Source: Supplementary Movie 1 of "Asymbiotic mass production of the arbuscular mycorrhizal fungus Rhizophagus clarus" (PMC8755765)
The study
Arbuscular mycorrhizal fungi normally depend on living plant roots. The authors culture R. clarus strain HR1 on solid medium with no plant, and test how fatty acids, organic nitrogen sources and plant hormones affect it.

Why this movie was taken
To follow the fungus over a long culture in one medium (TGM: base medium with potassium myristate, 400 or 500 µM for the time-lapse; peptone; the synthetic strigolactone GR24; and methyl jasmonate). Three or five parent spores, taken from a culture with carrot hairy roots, were placed in the centre of a plate; three round orange bodies near the centre of the first frame are consistent with these. Single panel, stereomicroscope with colour camera, transmitted light of constant intensity, no stain or fluorescent marker described, 28 °C in the dark. Images were taken every 2 h for about 8 weeks. The yellow number at bottom left is days after germ tube emergence (0 d to 56 d). Scale bar 500 µm.

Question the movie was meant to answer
What does the fungus do over time in this medium without a host, and what structures, if any, appear, where and when?

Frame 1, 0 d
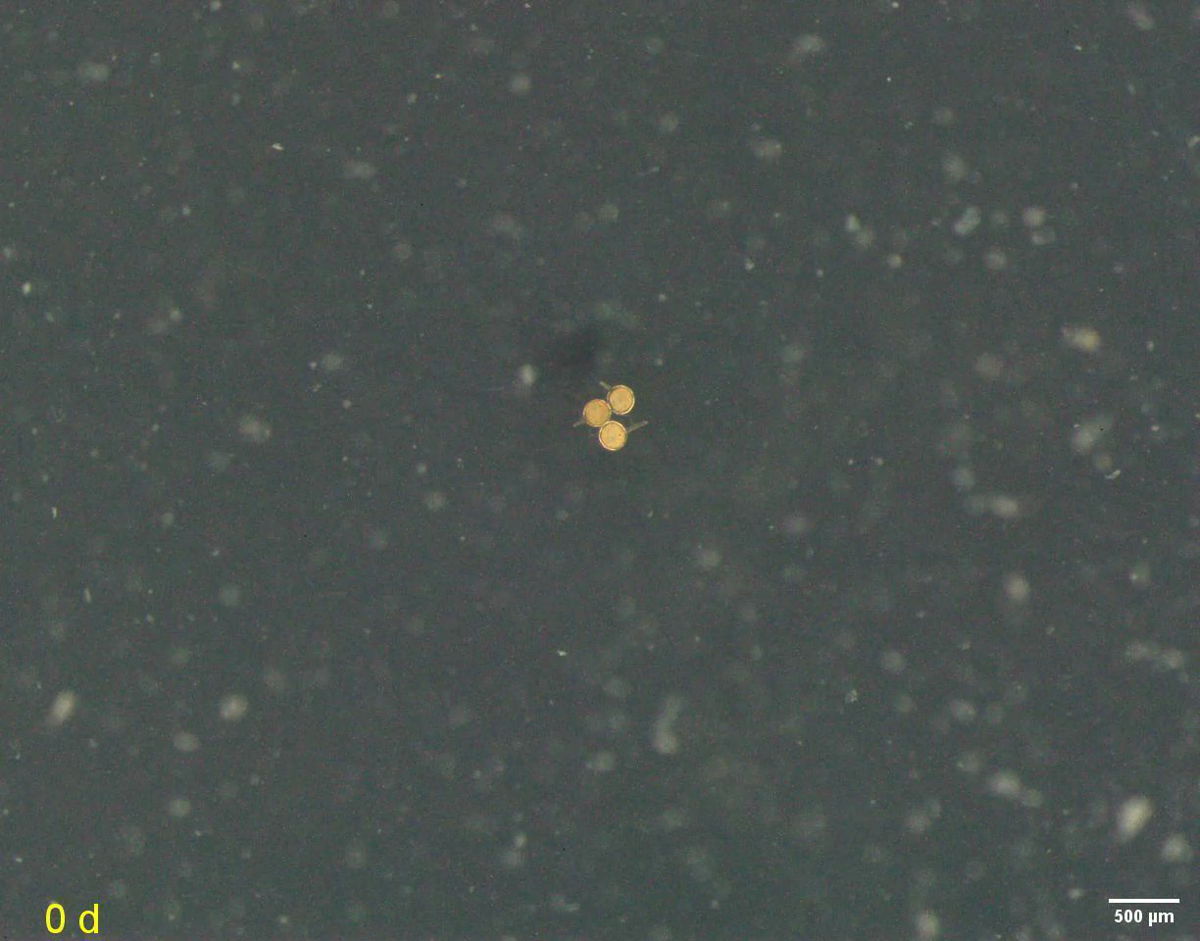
Three parent spores of Rhizophagus clarus sit together at the centre of the plate, each a single large multinucleate cell about 200 µm across. Known biology says their thick walls enclose lipid and some glycogen, which pay for germination and a short spell of coenocytic hyphal growth. Arbuscular mycorrhizal fungi lack the cytosolic fatty acid synthase needed to make long-chain fatty acids from scratch. They normally receive lipid and sugar from root cells through arbuscules, and without a host the germling usually stops growing with much of its reserve unspent.

Here the medium stands in for the root. Myristate offers a fatty acid, peptone organic nitrogen, GR24 a root-derived branching signal, and methyl jasmonate a plant hormone signal. The test is whether these sustain growth beyond the spore's own stores, and perhaps allow new spores.

At 0 d the fungus is at the very start: each spore bears only a short stalk, and no branched mycelium or daughter spores are visible. The stalks may be remnants of the hyphae that bore the spores, young germ tubes, or both, since germ tubes in this genus often emerge through the old attachment. The blurred particles scattered through the gel show no link to the spores and are probably undissolved medium, possibly myristate salt.

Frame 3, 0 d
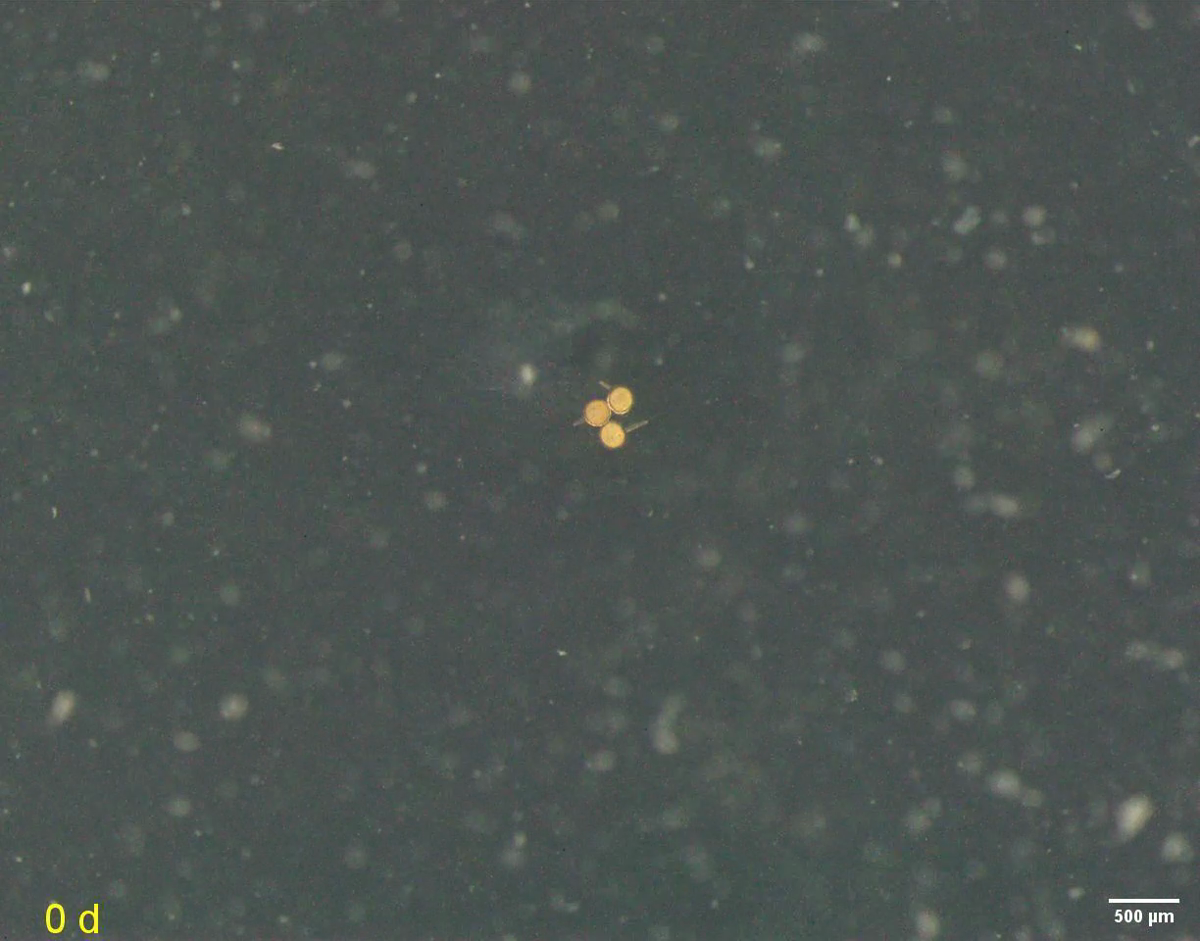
The fungus shows no visible growth over this interval, which falls within the first day. The three parent spores keep their size and grouping, and their stalks are about the same length as before. This favours reading the stalks mainly as remnants of the hyphae that once bore the spores, because an actively extending germ tube would be expected to lengthen noticeably over several hours. It does not rule out a tube that is only just starting.

The clock is set to germ tube emergence, so at least one spore has presumably begun to germinate. A young germ tube is only several micrometres wide and could easily be missed at this magnification. Any early growth is probably still paid for by the spore's own lipid, so nothing here yet tests whether myristate is being used. The fading shadow beside the spores is not connected to them and probably reflects the gel surface settling, not hyphae.

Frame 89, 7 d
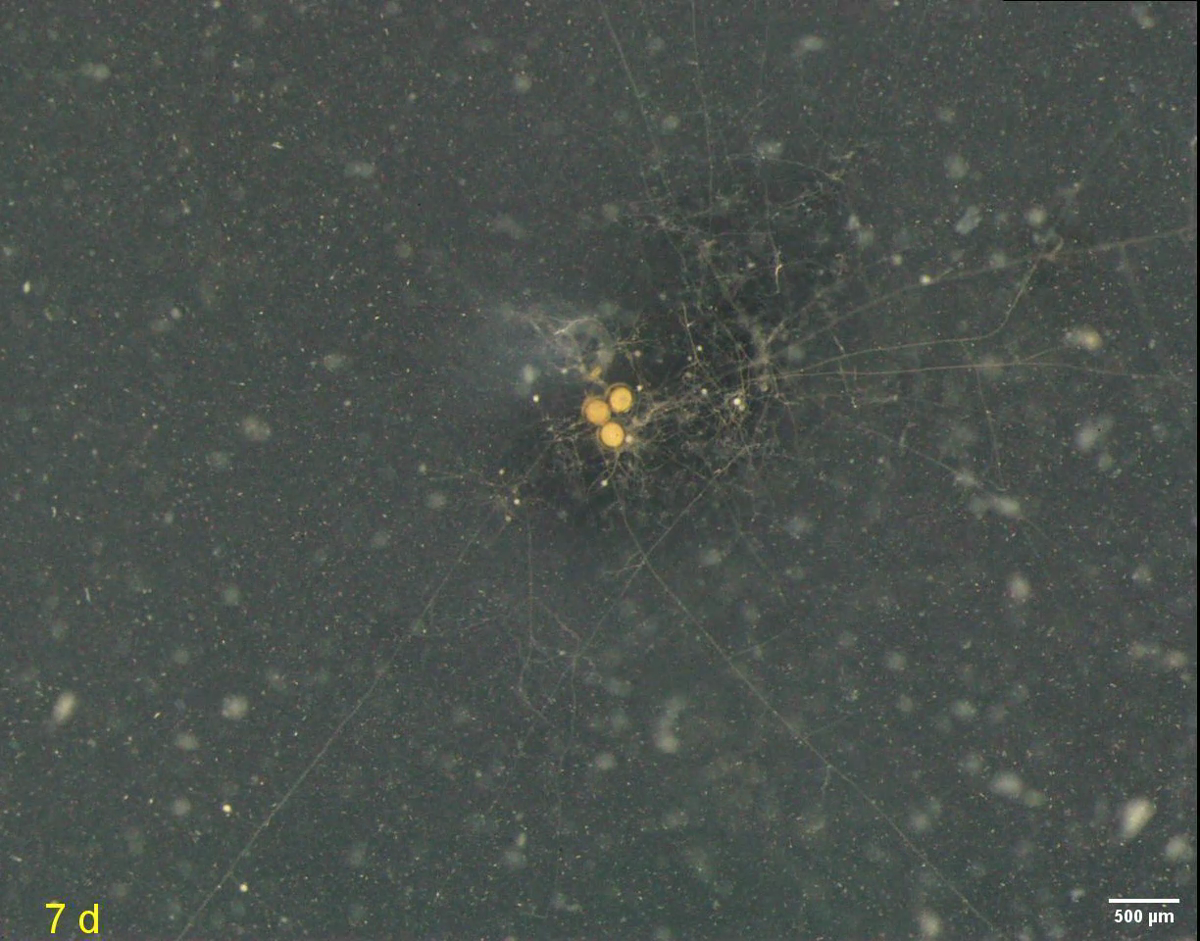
All three factors of colony building are now under way: the germlings extend, branch and probably begin to form daughter spores. Hyphae first lengthen visibly by day 2, running outward from the old stalks on two spores, which supports germination through the remnant attachments. From day 3 the fungus divides its growth between two forms: long, fairly straight runner hyphae that leave the field by day 7, and short, densely branched tufts near the parents and along the runners. Runners explore; the tufts probably increase absorptive surface, and GR24 may promote the branching, though no control is shown here.

From late on day 4, small round bodies roughly 40-50 µm wide swell among the branched hyphae, each brightening within about half a day, and about 20 are present by day 7. They are probably immature spores, though vesicle-like swellings are possible. Not all keep what they receive: two of the first, bright on days 5-6, dull markedly by day 7 while neighbours stay bright, so their contents are perhaps being withdrawn or lost. The gel darkens around the dense tufts, perhaps because hyphae deplete or dissolve a light-scattering myristate precipitate. The parents have not visibly emptied, but their reserves could still fund this growth.

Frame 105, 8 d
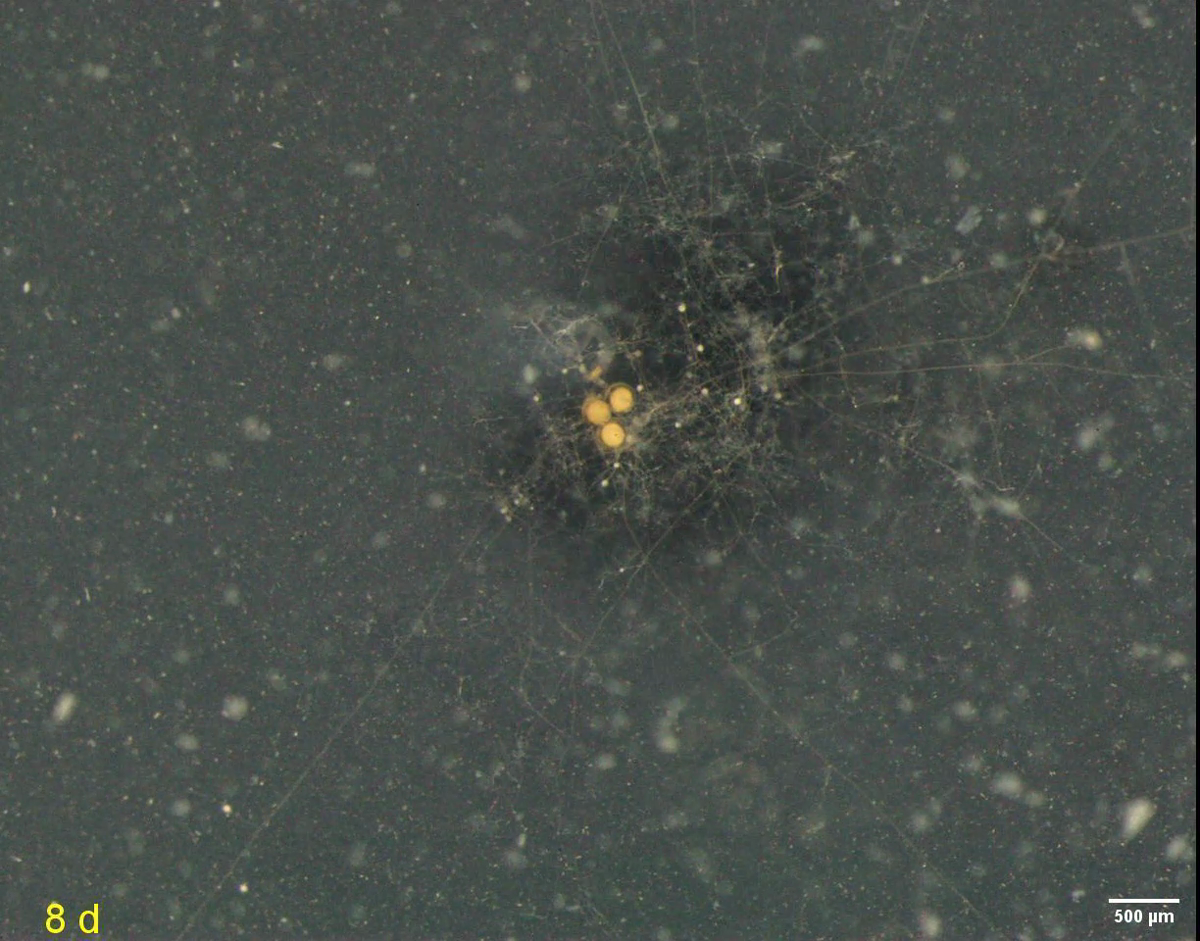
The fungus now puts most of its visible growth into filling in territory it already holds. The finely branched hyphae thicken into a near-continuous mesh around the parents and through the region the runners first crossed, while few new runners appear. Such branching adds thin, absorptive surface to one shared cytoplasm, probably to take up myristate and peptone products. The dark zone in the gel spreads with this mesh, and a smaller one deepens around a distant tuft on a runner. Bare runners have little darkening, which strengthens the link to dense branching, though not to myristate itself.

The mycelium also adds round bodies, reaching about 25. On one hypha, a second appears about 300 µm beyond the first, becoming distinct within several hours. That fits local swelling as cytoplasm and lipid flow in, probably young spores.

There is turnover as well. The first body to form, bright on day 5, has dulled to little more than a small brownish spot, and another that was bright on day 6 has faded almost as far, while some equally early neighbours hold much of their brightness. The early sinks therefore seem partly provisional, and material may be reclaimed or lost. The parents' unchanged look cannot exclude stored lipid as the source.

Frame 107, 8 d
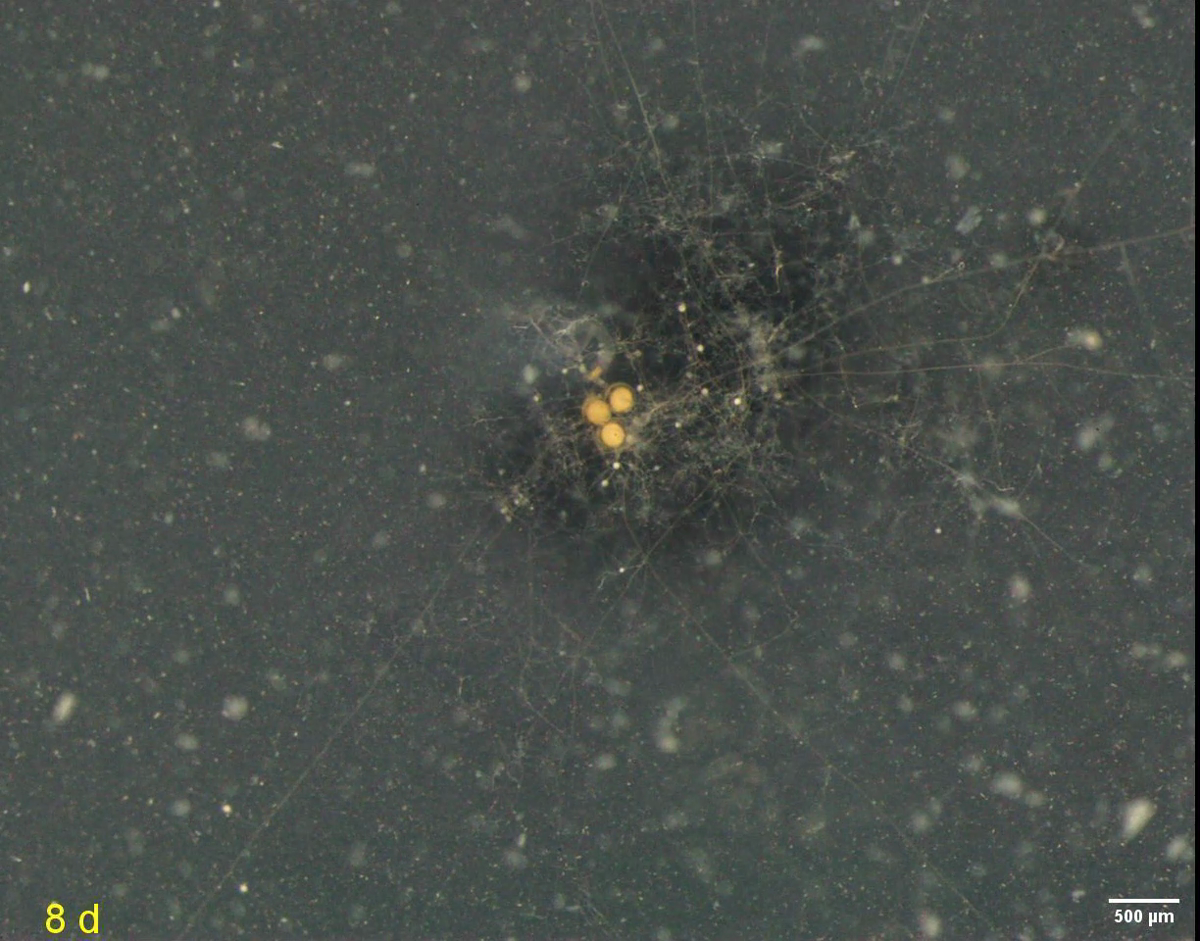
The fungus probably starts another young spore, this time well outside the dense mesh. About 2.5 mm from the parents, in sparsely colonised gel, a faint speck becomes a bright, round body roughly 40 µm wide within the same day, while nearby particles keep their sharpness, so refocusing is unlikely. The hypha carrying it is not resolved. It lies near a runner and its fine side branches, so it probably sits on one of these. In the same hours at least two more bodies brighten within about 0.5 mm of the parents, so near and distant sinks are filling at once.

Swelling this fast suggests that existing hyphae deliver cytoplasm and lipid to one point, since local uptake alone would probably be slower. In related fungi, nuclei have been filmed migrating from the hypha into developing spores [PMC3060866]. If it is a spore, the runners act as supply lines as well as explorers, and spore formation is not confined to the mesh.

Elsewhere the mesh, runners and dark zones look nearly unchanged, so hyphal growth over these hours is too small to resolve. The parents also look the same, leaving the source of the lipid open.

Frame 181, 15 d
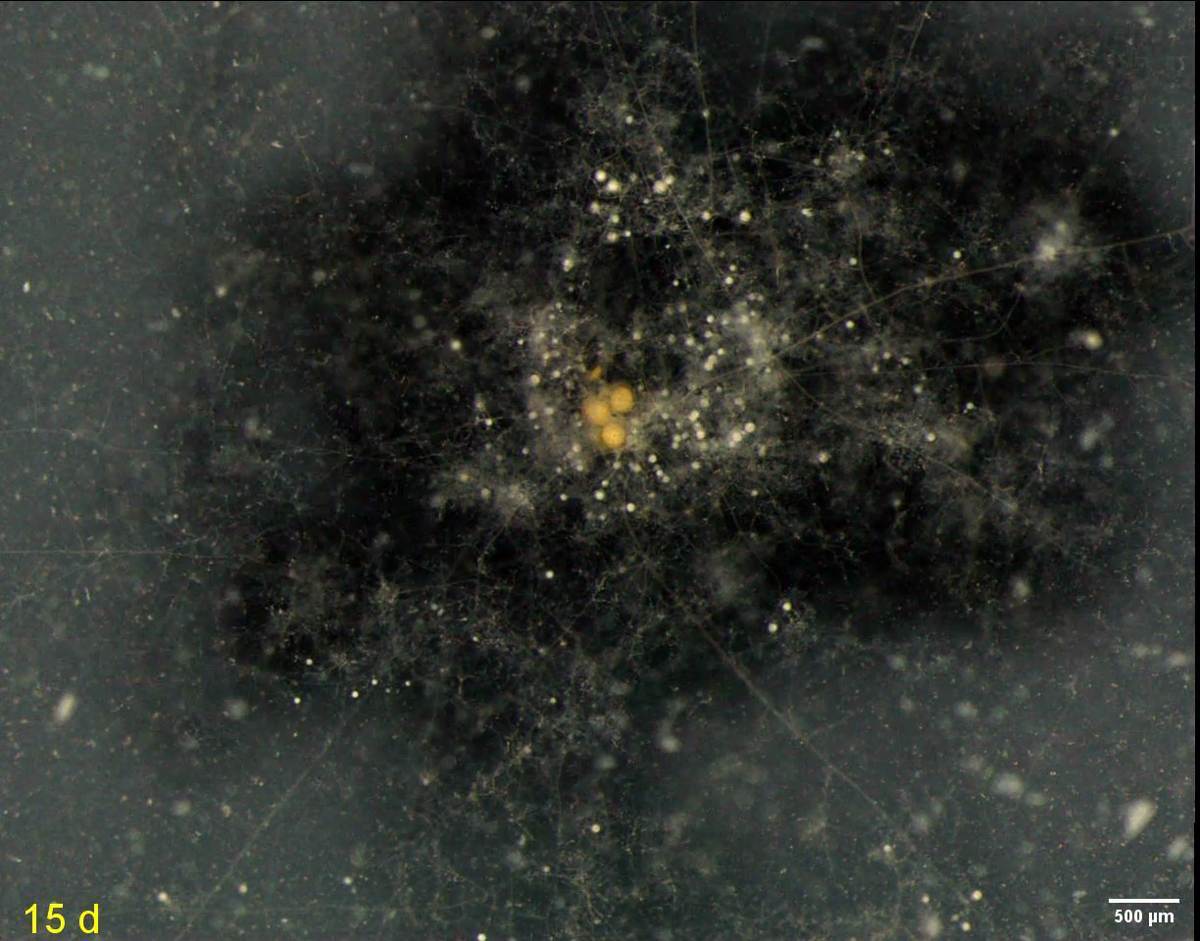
The fungus now expands and makes probable spores at the same time, and both speed up after about day 12. Fine branches fill new ground along existing runners, separate tufts merge, and the dark zone grows from roughly 3 to 7 mm across, overtaking formerly bare gel. The darkening still follows branching, consistent with hyphae clearing a light-scattering nutrient such as myristate, though chemistry is not shown.

Round bodies rise from about 25 to roughly 160, densest in the oldest mesh. Many enlarge to 60-80 µm but stay paler and smaller than the parents, as expected of immature spores. A cluster beyond the parents swells largely between days 13 and 14, and others line up along an outer runner by day 15. Local absorptive mesh probably feeds these sinks.

The bodies' combined volume now probably matches or exceeds that of the three parents, which have not visibly shrunk or emptied. This makes stored reserves an unlikely sole source and favours uptake from the medium, without identifying the nutrient.

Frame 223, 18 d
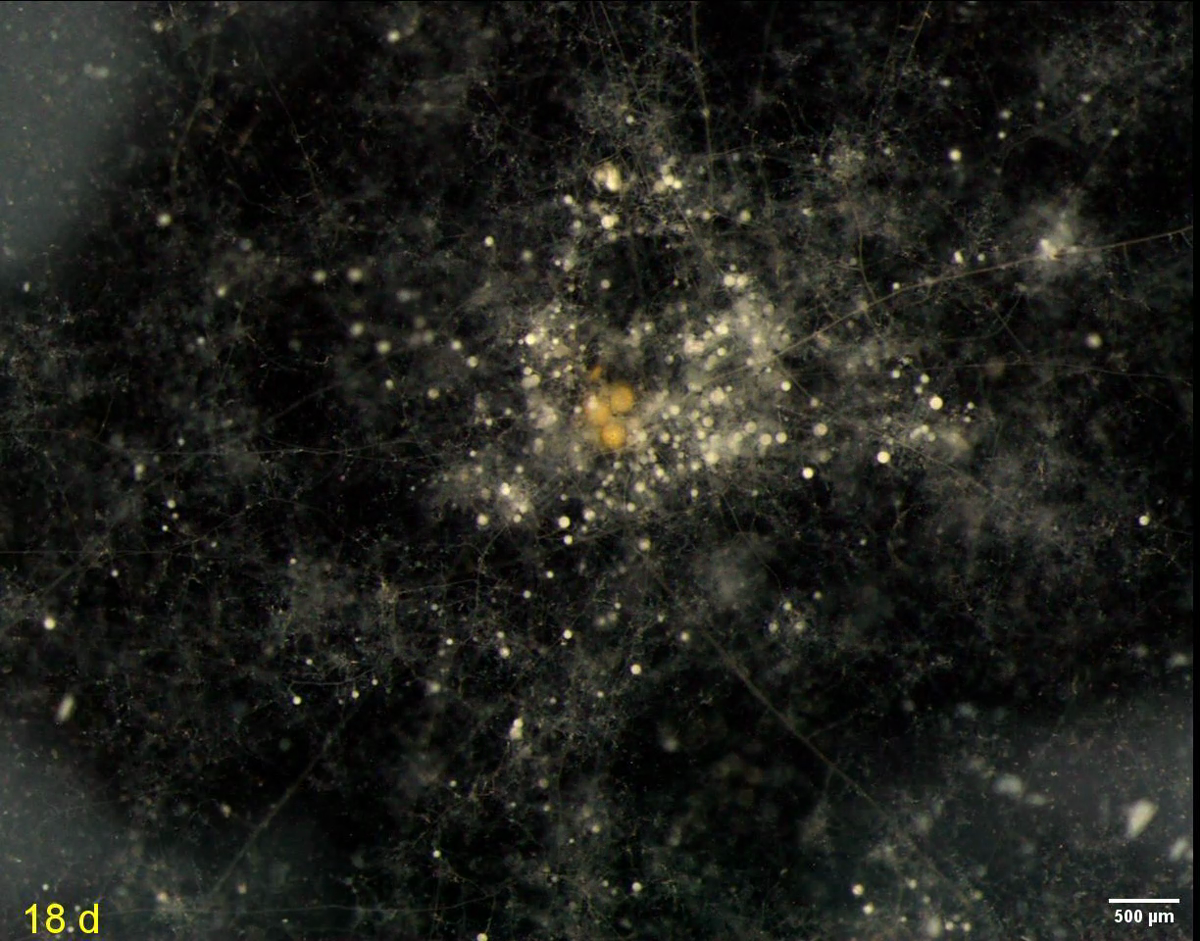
The fungus keeps expanding and provisioning probable spores together, with no sign yet of trading one for the other. Fine branching carries the dark zone outward by about 1.5 mm on its slowest flank, until only the corners of the field keep hazy gel. The smooth front reaches some sparsely branched ground, so hyphae may be drawing down a diffusing nutrient rather than clearing it only on contact.

Round bodies now number about 260. The oldest mesh packs in more of them and its bodies enlarge, while newly occupied ground gains scattered ones. The cluster beyond the parents swells into a tight clump, and a lone body near a runner becomes prominent around days 17-18, reaching about 90 µm.

Their combined volume now probably exceeds that of the three parents clearly. The parents look unemptied though partly veiled by mesh. That strengthens the case for uptake from the medium, although volume does not measure lipid. The bodies remain paler than the parents, so maturity is unproven.

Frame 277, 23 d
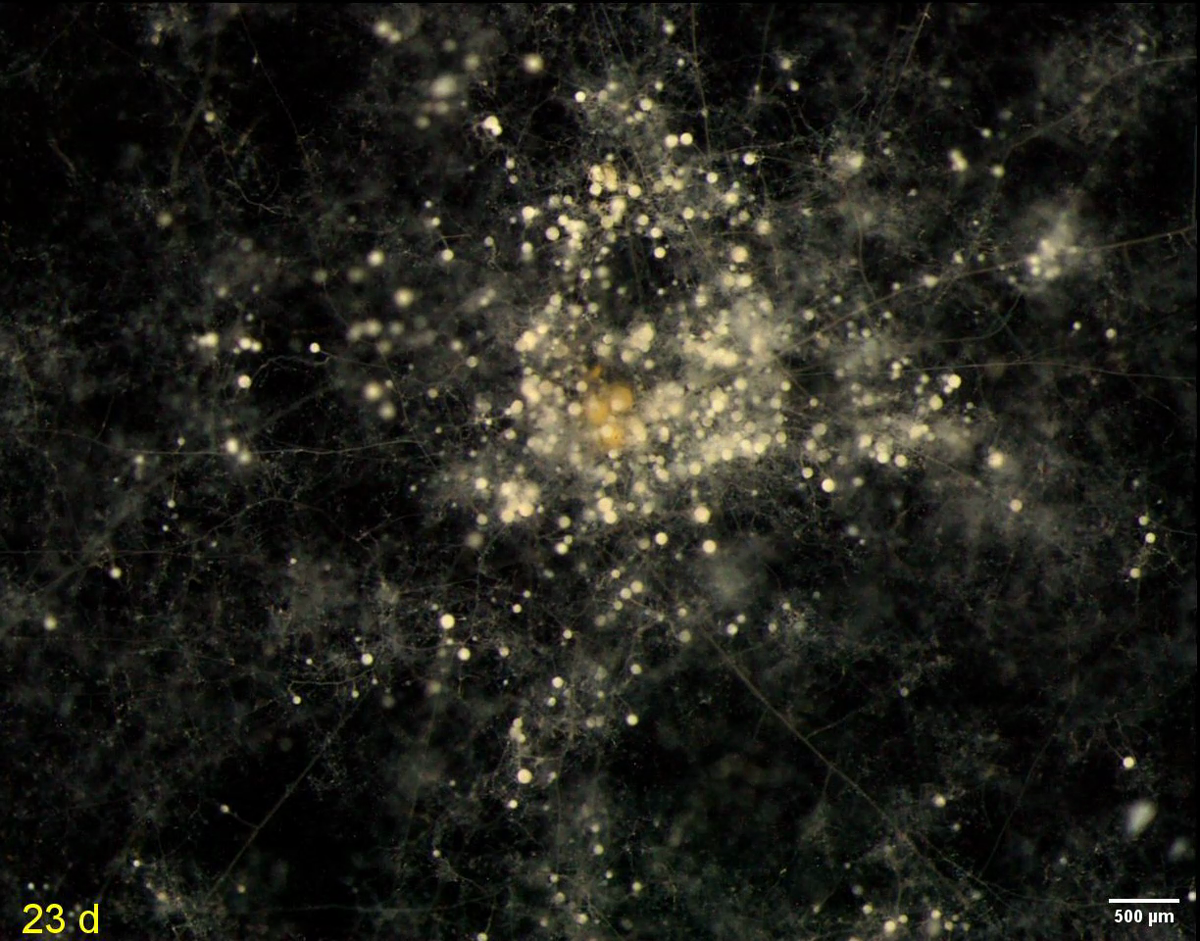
The fungus now puts most of its visible growth into probable spores. The runners and the outer mesh change little, while round bodies multiply into the hundreds and crowd the oldest mesh. Many bodies enlarge steadily to about 80–100 µm. A loose group develops around the clump beyond the parents from day 19, and more bodies appear farther out by day 23. Such steady filling of many bodies at once suggests the shared cytoplasm keeps delivering lipid and nuclei to them from an established absorptive network.

The last hazy gel clears by about day 22, and several loose particles fade or vanish with it. That supports dissolution of a precipitate as hyphae draw down a nutrient, possibly myristate. Dissolved nutrient may remain, so clearing need not mean starvation, although falling supply could favour sporulation.

The parents keep their deep pigment behind the crowd and show no obvious emptying. The new bodies remain paler, so their maturity and viability are still unproven.

